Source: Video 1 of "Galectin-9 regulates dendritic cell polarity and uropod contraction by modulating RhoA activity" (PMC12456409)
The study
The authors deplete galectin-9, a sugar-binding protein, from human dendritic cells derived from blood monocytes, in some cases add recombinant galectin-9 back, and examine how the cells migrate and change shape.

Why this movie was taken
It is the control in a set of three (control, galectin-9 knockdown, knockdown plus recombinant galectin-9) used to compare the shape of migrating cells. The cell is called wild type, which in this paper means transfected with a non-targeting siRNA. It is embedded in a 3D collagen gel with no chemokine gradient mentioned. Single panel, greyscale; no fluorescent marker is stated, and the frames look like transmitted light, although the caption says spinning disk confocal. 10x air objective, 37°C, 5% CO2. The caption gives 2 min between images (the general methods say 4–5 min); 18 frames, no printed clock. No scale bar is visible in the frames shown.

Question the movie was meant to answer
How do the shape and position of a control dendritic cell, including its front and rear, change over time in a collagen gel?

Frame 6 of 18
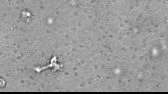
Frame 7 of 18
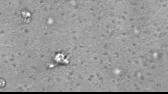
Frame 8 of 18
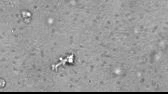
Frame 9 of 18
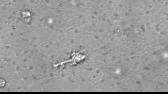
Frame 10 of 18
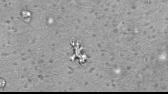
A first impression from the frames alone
The rear moves in large jumps, each after the cell reaches a similar stretched length. Seen: the rear creeps or stalls while the cell stretches (frames 6, 8-9, 12-13, 15), then jumps within one interval (6-7, 9-10, 13-14, 15-16). By eye the jumps are alike, about half a stretched cell length each, and stretched lengths before release fall in a narrow range, although waiting times differ. Inference: release may be triggered by length or tension rather than by a clock. In other dendritic cells, microtubule loss in protrusions far from the centrosome activates RhoA and retraction, so a long tail could trigger its own withdrawal. Galectin-9 loss might raise this threshold rather than weaken contraction in general. Four events in one cell make this only suggestive.

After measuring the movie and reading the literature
Cell rear jumps; constant release length not shown
In one control dendritic cell crawling in collagen, the front moves fairly steadily while the rear stalls and catches up in jumps, but the movie does not show that the jumps begin at a particular cell length.

The length-trigger idea needs three tests. Whether release lengths are narrower than chance was tested and came out against it. Whether release probability depends on length across many cells, and whether microtubules or myosin cause release, cannot be tested here.

What is seen is an intermittent rear. In this one control cell the front and body advance fairly evenly while the rear waits and catches up: step variation is 0.90 for the rear, 0.36 for the front and 0.29 for the body. The difference survived all 27 choices of axis, edge definition and time window (P no higher than 0.01), and stationary objects barely moved.

The jumps are not clearly alike. Along the axis they span 0.20 to 0.57 of cell length; 13-14 is mainly sideways loss of a bent tail end, and at 9-10 the cell becomes multi-pronged.

Release lengths of 33.4, 37.9, 43.3 and 37.2 pixels look narrow, but a big shortening must start from a long shape. Shuffling the cell's own lengths gave an equally narrow set in 18% of trials, and an autocorrelated simulation in 45%. A fifth jump, as large as the first, starts from 28.6 pixels; including it, the scatter matches that of all frames.

Some measurements favour length. The four pre-jump frames are among the five longest, though selection alone does this in 23% of trials. Rear step correlates with axial length (rho 0.61, p 0.047, 11 intervals), but length contains the rear's own position. A soft effect therefore remains possible.

The knockdown and add-back cells also stall and jump, one cell each. The knockdown tail releases near 67 pixels, stalls, then releases near 49; the add-back cell near 40 and 55. Two events per cell argue against one sharp length but allow no conclusion about treatment, and nothing separates a raised threshold from weaker contraction or excess adhesion, which the authors leave open.

Timing matters: Fig 5A panels imply about 3.5 minutes per frame, not 2, so a "jump" may be minutes of smooth retraction.

The paper already reports uropod contraction with forward movement, uropod duration and rear velocity, and proposes GEF-H1 release from microtubules upstream of uropod contraction. The nearest paper opened, PMC7265309, shows microtubule-controlled retraction limiting length in dendritic cells. What is left is a numerical description of one cell: a real, ordinary behaviour, with the length trigger unsupported rather than disproved.

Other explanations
(1) Length- or tension-triggered release. For: the correlation and rank result above. Against: both partly built in (rank result 23% by chance); jump from 28.6 px; the knockdown cell releases at 67 px, stalls at 47-49, then releases at 49. Soft length dependence 15%, sharp threshold under 5%. Length is not tension: tension was not measured. (2) Random yielding of gel or adhesion anchors. For: bent tail and sideways release at 13-14. Against: no visible fibres or adhesions. Overlaps with the best explanation and cannot be separated from it. (3) Smooth but fast retraction, undersampled at about 3.5 min. Not excluded; needs intervals of seconds. (4) Prong identity switching: likely contributes at 9-10 and 10-11. (5) A clock: gaps of 3, 4 and 2 intervals (then 1 with the fifth jump) look irregular but are too few to test.

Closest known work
Nearest: PMC7265309 (opened). Migrating dendritic cells: microtubule loss in protrusions remote from the MTOC triggers RhoA/Lfc retraction, preventing the cell from 'getting too long or ramified'; Lfc loss elongates cells in collagen. Same: cell type and shape-dependent retraction. Differs: it images microtubules; no fixed release length in the passages read. PMC6863396 (opened): LOW rear membrane tension forms caveolae that activate RhoA via Ect2, giving rapid rear retraction in 3D; cancer cells, opposite sign of tension. PMC7984637 (opened): model rear retraction switches stochastically without clear periodicity; one real cell with a rapid phase; cancer cells. PMC3808352 (abstract only): uropod retraction defect and reduced RhoA in filamin-A-null neutrophils. PMC3523968 (abstract only): theory of 'walking' cells with a fixed then released tail. Left as new: only the numerical description of rear against front steps in one cell.

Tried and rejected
Drift, repeated frames and brightness as causes. Choice of axis, edge percentile and window as the cause of the rear-front difference (27 combinations). Choice of segmentation as the reason for the null result (12 settings). The add-back automatic far tip follows front spikes or debris in many frames, so only frames 6-8 and 13-15, where it sits on the tail by eye, were used; knockdown frames 17-18 were excluded likewise. Lengths in µm are not given because the Fig 5 caption gives both 50 and 10 µm. Not runnable here: release probability against length in many cells, sampling in seconds, microtubule or myosin imaging. Stick-slip literature searches returned mostly physics papers, so absence there is weak evidence.

